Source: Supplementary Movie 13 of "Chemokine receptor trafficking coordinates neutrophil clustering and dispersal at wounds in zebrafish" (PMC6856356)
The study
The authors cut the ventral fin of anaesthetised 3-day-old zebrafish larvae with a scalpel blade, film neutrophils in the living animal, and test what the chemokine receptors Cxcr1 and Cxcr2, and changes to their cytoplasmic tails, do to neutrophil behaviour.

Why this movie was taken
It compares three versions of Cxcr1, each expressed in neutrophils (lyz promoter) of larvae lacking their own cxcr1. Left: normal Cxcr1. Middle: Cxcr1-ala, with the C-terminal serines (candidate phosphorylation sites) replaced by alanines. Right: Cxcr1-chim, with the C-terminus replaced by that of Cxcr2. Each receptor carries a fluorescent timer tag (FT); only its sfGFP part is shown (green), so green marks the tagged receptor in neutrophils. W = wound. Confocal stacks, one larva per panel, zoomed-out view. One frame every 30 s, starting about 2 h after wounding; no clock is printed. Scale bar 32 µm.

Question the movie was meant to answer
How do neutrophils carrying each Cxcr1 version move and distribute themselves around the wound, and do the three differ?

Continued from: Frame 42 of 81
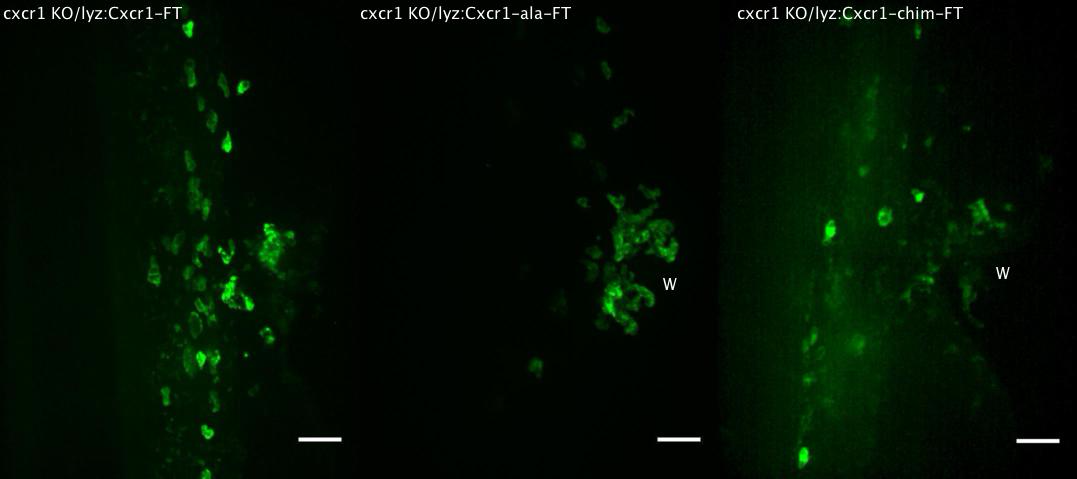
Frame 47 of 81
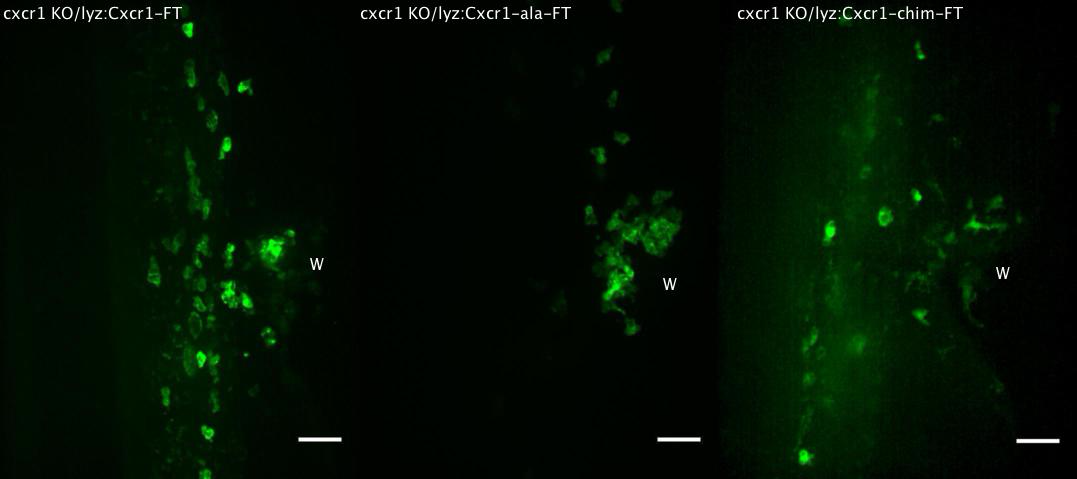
Cxcr1-ala neutrophils re-close the gap at the wound and tighten into two denser masses. The hook in the lower clump closes into a ring within 30 s, collapses by a minute, and the clump then stretches upward to join the upper cluster as a column. By 90 s, wound-facing cells above pack into a rounded ball that persists to the end. One cell at the lower tip stays in place as the clump draws away from it, with a thin strand reaching toward it: shared cues do not capture every member, and the strand is probably a tail or retraction fibre. Four cells above advance roughly 15–23 µm, so convergence continues. The cell below moves only about 12 µm, then dims almost to nothing, close to where an earlier approaching cell also faded; both probably crossed tissue at a different depth.

The normal-Cxcr1 wound group also keeps its newcomer and becomes more compact and brighter, while the forked, arched profile just inward of it shortens into one compact cell. Cxcr1-chim neutrophils near the upper wound stretch into a thin, branched band, and a cell below the loose band rounds up; neither yields a dense clump.

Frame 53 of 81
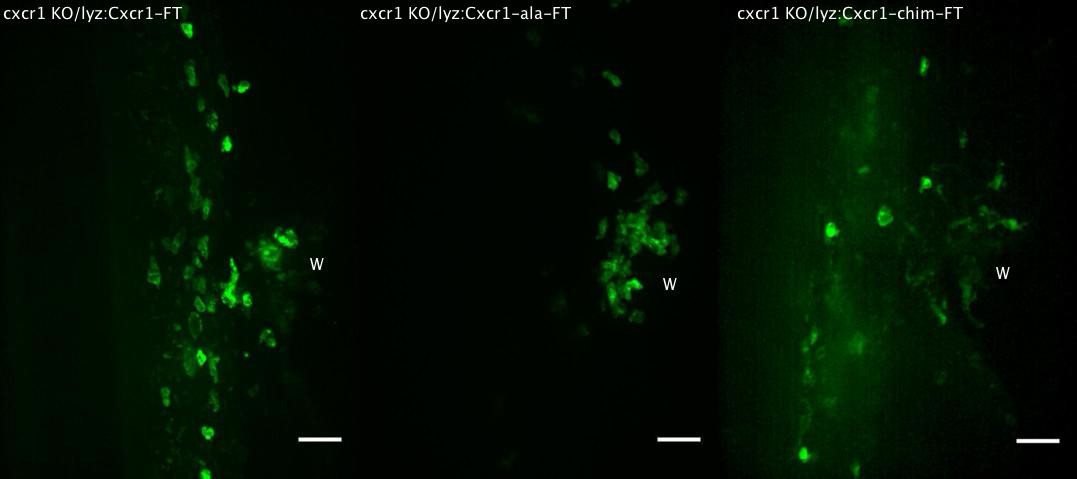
The ball that Cxcr1-ala neutrophils packed beside the wound was also temporary, loosening into a band within 30 s and then an open, ragged edge. By 90 s the two masses form one crescent; over the next 90 s its waist thins and the lower clump splits into small groups. The cell left at the lower tip becomes continuous with the clump, so its separation did not last. Four cells above meanwhile advance roughly 20–30 µm, remaining strung out: long-range attraction appears steadier than cell–cell cohesion. The faded cell below reappears as dim signal within 30 s and drifts on toward the clump, so it had changed depth and kept its heading.

In the normal-Cxcr1 wound group, a bright cell stretches across the group, then rounds up at its wound-facing upper edge by two minutes, leaving dimmer neighbours behind; even a compact crowd lets members crawl through or over it. Just inward, a compact cell elongates until it joins its lower neighbours in a strand about 30 µm long.

One Cxcr1-chim neutrophil below the loose band elongates and shifts roughly 15 µm woundward, while its neighbours remain thin, branched and dispersed.

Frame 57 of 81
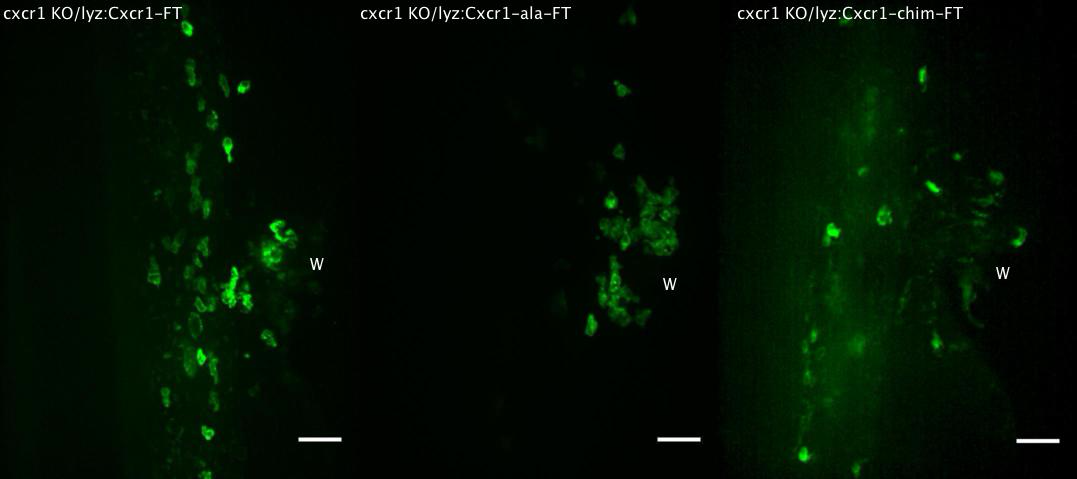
Cxcr1-ala neutrophils are redistributing between groups again: the wound takes in cells from above while the crowd splits below. By one minute, two outlying cells bridge onto the wound-facing upper edge, which packs into a dense, upright mass by two minutes. A bodyward group pulls partly away from it, and the lower clump has separated by 90 s and stretches into a column. One newcomer touches, parts and rejoins within a minute, so contact itself does not hold a cell. Three others above still advance roughly 11–16 µm, while one below the clump brightens with little travel, probably rising into the imaged depth.

In the normal-Cxcr1 wound group, the bright cell opens into a hook, perhaps wrapping a neighbour, and an upper body-side cell draws out a thin tail. A Cxcr1-chim neutrophil below the loose band moves about 20 µm farther from it, while a wound-edge cell shortens into a compact body. Some local movement is therefore not woundward, though one cell cannot establish dispersal.

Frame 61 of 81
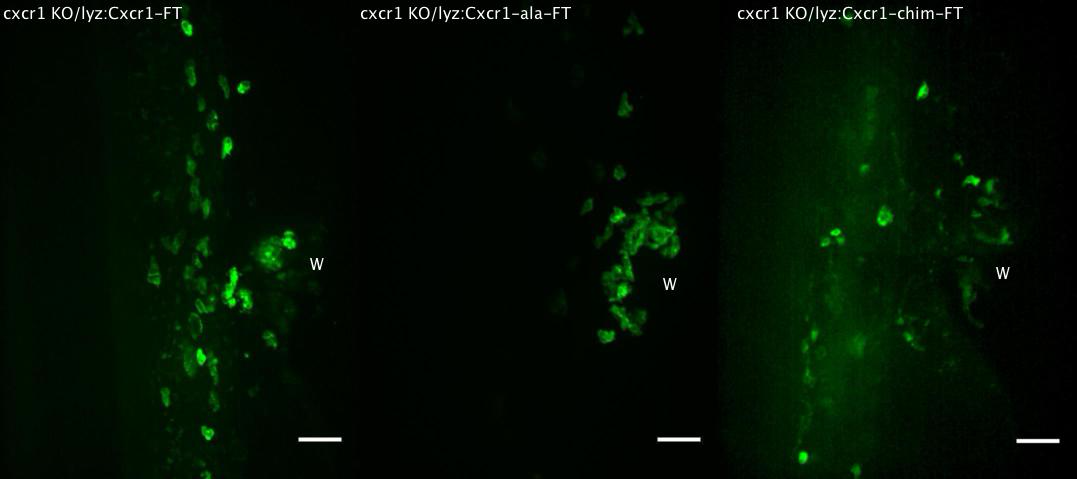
Cxcr1-chim neutrophils can still sustain a directed run. One at the bodyward edge of the wound region travels about 30 µm woundward over two minutes, stretching midway, and reaches the loose band, so weak compaction here is not a failure to crawl. The cell below the band instead elongates bodyward, moving about 20 µm before dimming, so traffic runs both ways. Nearer the body, a bright cell resolves into two or more small bodies, perhaps overlapping cells separating.

Cxcr1-ala neutrophils rejoin across the gap within 30 s and form a long crescent by a minute; by two minutes its lower end breaks off and the upper mass opens into strands. Two cells above still advance about 12–16 µm, another appears on the bodyward side, and the cell below skirts the clump woundward without joining. Recruitment thus continues as contacts turn over.

The normal-Cxcr1 hook closes within 30 s into a compact, lobed body at the wound-facing edge, so any wrapping was brief.

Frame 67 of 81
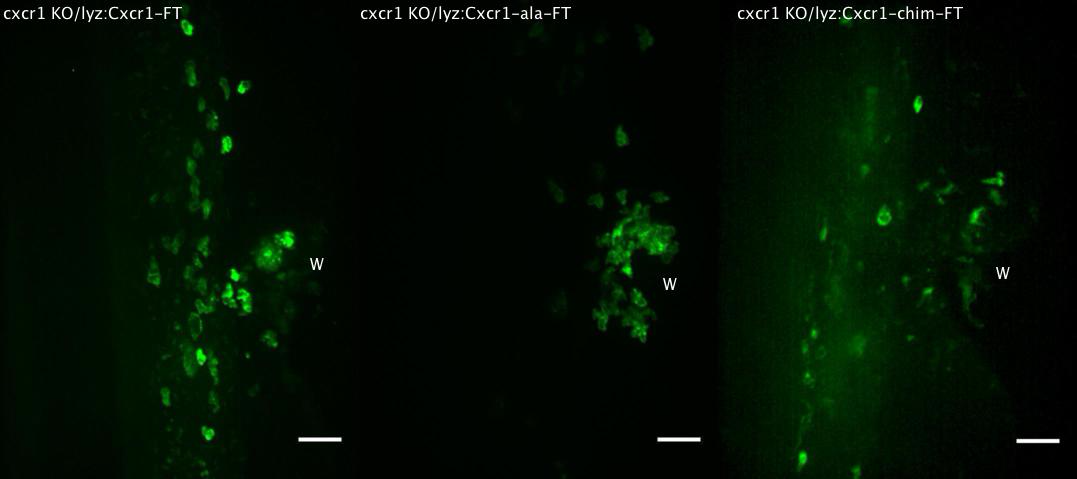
Cxcr1-ala neutrophils shift their main mass upward along the wound as the middle group leaves the lower clump's side and joins the upper cluster. The upper mass first rounds around a small signal-free centre while its link below thins and parts within a minute. Middle cells then stretch and move up; a bright one spans to the lower clump as a strand roughly 30 µm long for about a minute before that connection breaks. Such strands are probably cells pulled between competing contacts or cues. Two cells above advance roughly 18–24 µm, but several stop separately at the upper edge, so arrival and cohesion again come apart.

In the normal-Cxcr1 larva, the strand inward of the wound group resolves into rounded cells, so it was a temporary chain; the group itself holds. Cxcr1-chim neutrophils at the upper wound extend bodyward in a broken row, loosening further. Nearer the body, one of the small bodies dims away while another elongates, consistent with separate cells, one perhaps leaving the imaged depth.

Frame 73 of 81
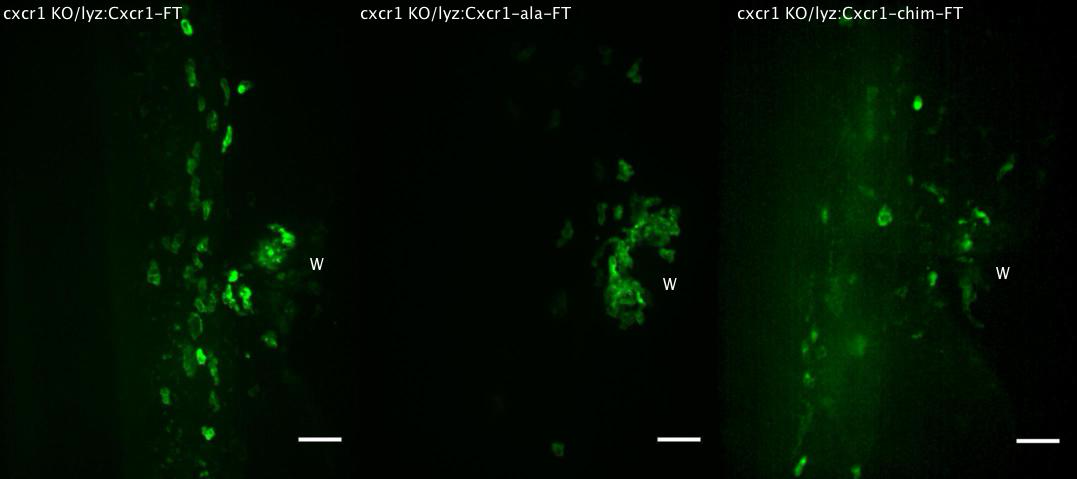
Cxcr1-ala neutrophils reverse the upward shift I described last time: cells hanging from the upper cluster spread down to the lower clump, forming a crescent that is still whole at three minutes. The middle group rounds up within 30 s, stretches into a column by a minute and stays linked for the remaining two minutes, while the lower clump closes into a ring and then compacts. Cohesion is still local, since a wound-facing cell splits from the upper cluster as the column holds. Cells outside remain attracted: two above advance about 25 µm, one bodyward moves roughly 30 µm, and another climbs into view from below. Convergence from several sides fits a persistent source at the wound or in the crowd.

In the normal-Cxcr1 larva, the bright cell stretches over the group's upper edge, but the group stays compact. Cxcr1-chim neutrophils at the upper wound briefly align into a slanting chain at two minutes, then break into small, separate bodies, so contacts form but do not build a clump.

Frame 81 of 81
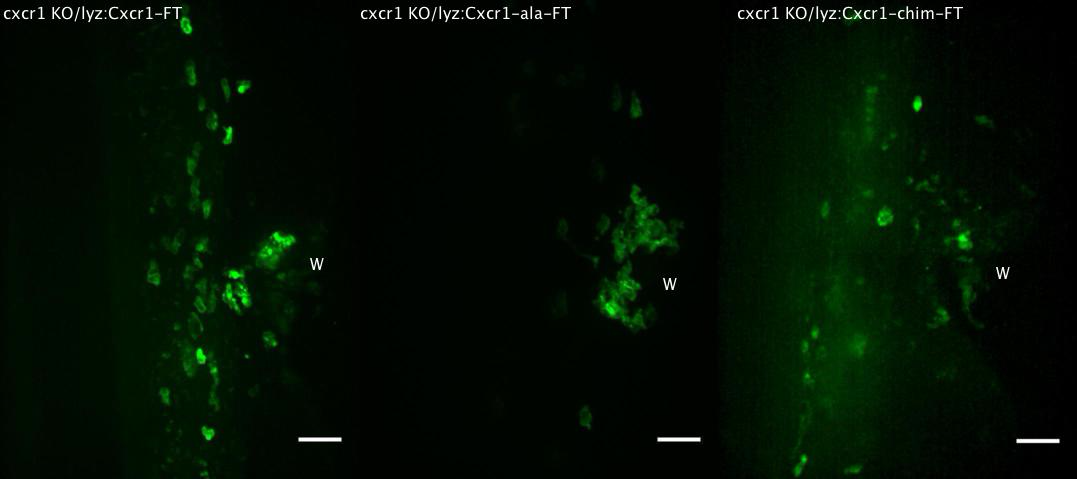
Cxcr1-ala neutrophils part once more: the crescent breaks within 90 s, and the two masses only approach again at the end. Recruitment persists regardless. The cell perched above meets the upper cluster by two minutes, cells on its bodyward side come into contact, and outlying cells above and below crawl about 25–35 µm closer over four minutes. A bodyward cell holds position but extends a thin process of roughly 35 µm with a widened tip toward the gap, probably an exploratory arm.

One Cxcr1-chim neutrophil travels nearly 40 µm along the fin away from the wound, while others gather in a small knot at the wound edge that tightens over the four minutes and is still there at the end. These cells can therefore hold together locally, but only a few do. The normal-Cxcr1 group stays compact and its file largely still.

Overall, crowding is densest with Cxcr1-ala, compact but smaller with normal Cxcr1, and loose with Cxcr1-chim. This suggests that the tail tunes clustering, with Cxcr1-ala perhaps prolonging signalling, but one larva each cannot establish it.

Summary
Wounded fin releases signals, including Cxcl8-family chemokines in other work, that Cxcr1 converts into polarised, actin-driven crawling; neighbouring neutrophils may add local cues such as LTB4 (PMC7372224). Times below count from the first frame, about 2 h after wounding.

At 0 min, neutrophils had already reached the wound in all three larvae. Those with normal Cxcr1 formed a small wound group beside a file along the body. Over the first 10–15 min, cells on the file's outer edge and in the fin fold ran toward wound level at about 5–7 µm/min; one then stopped short, others stretched into strands up to 55 µm long, and several reached the group (about 10–16 and 20 min). After that the file was largely still and the group stayed compact.

Cxcr1-ala neutrophils crowded the wound from the start. Their clusters parted and rejoined throughout, often within 1–2 min, while outlying cells kept arriving from above and below, from the first minute to the last, at about 5–8 µm/min. Two of them faded on the way and reappeared, having probably changed depth.

Cxcr1-chim neutrophils crawled efficiently, with runs of 20–40 µm, but gathered loosely. Traffic went toward the wound (0–2, 6–8 and about 30 min) and away from it (28–30 and 36–40 min); a small knot held at the wound edge over the last 4 min.

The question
The movie answers partly. All three versions permit crawling and approach to the wound, and the few cells that could be followed moved at similar speeds, so the visible difference is in distribution. Normal Cxcr1 gives a small, compact wound group (roughly 700–800 µm² of signal) with many cells left along the body; Cxcr1-ala gives the largest, densest crowd (about 2,400 rising to 2,800 µm²), with continued inward movement; Cxcr1-chim gives a scattered population, split into about ten pieces. Frames 1, 34, 53 and 81 show this contrast; frames 1–28 and 30–53 best show Cxcr1-ala convergence, and 57–61 and 73–81 show mixed Cxcr1-chim directions. The differences were largely present at frame 1, so their origin was not filmed. Neutrophils with no Cxcr1 at all also gather at wounds in this study's Supplementary Movie 8, so arrival alone cannot be credited to the transgene. One larva each, unequal cell number and signal (the Cxcr1-chim panel also fades about 20%) leave receptor effects unproven.

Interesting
1. Cxcr1-ala neutrophils keep converging while their clusters repeatedly break and re-form (frames 1–81). Long-range attraction and local cohesion may use different cues, perhaps wound chemokine and LTB4. The pattern is clear, the mechanism speculative. Track cells while blocking LTB4 synthesis or its receptor, and compare arrival with contact duration.

2. Cxcr1-ala neutrophils repeatedly ring a signal-free space in the lower clump (frames 3–7, 30–42 and 68–73), each time within about 6 µm of the same spot. They may surround debris, an unlabelled macrophage or a dying cell, as zebrafish swarms form around dying pioneer neutrophils (PMC8298094); chance packing is less likely but possible. I am fairly sure of the recurrence, unsure of what is there. Add macrophage and cell-death markers, then ablate macrophages.

3. Receptor signal is rim-like in several stationary normal-Cxcr1 file cells but beaded in cells moving between file and wound (frame 22); in the closer view of the same larvae (Supplementary Movie 9), Cxcr1-ala cells at the wound look smoother and less beaded. Local ligand may drive internalisation of the normal receptor and the altered tail may resist it. Confidence is moderate, since cell shape and brightness could mimic this. Image with a membrane marker, deplete Cxcl8, compare the tail variants, and read the timer ratio for receptor turnover.

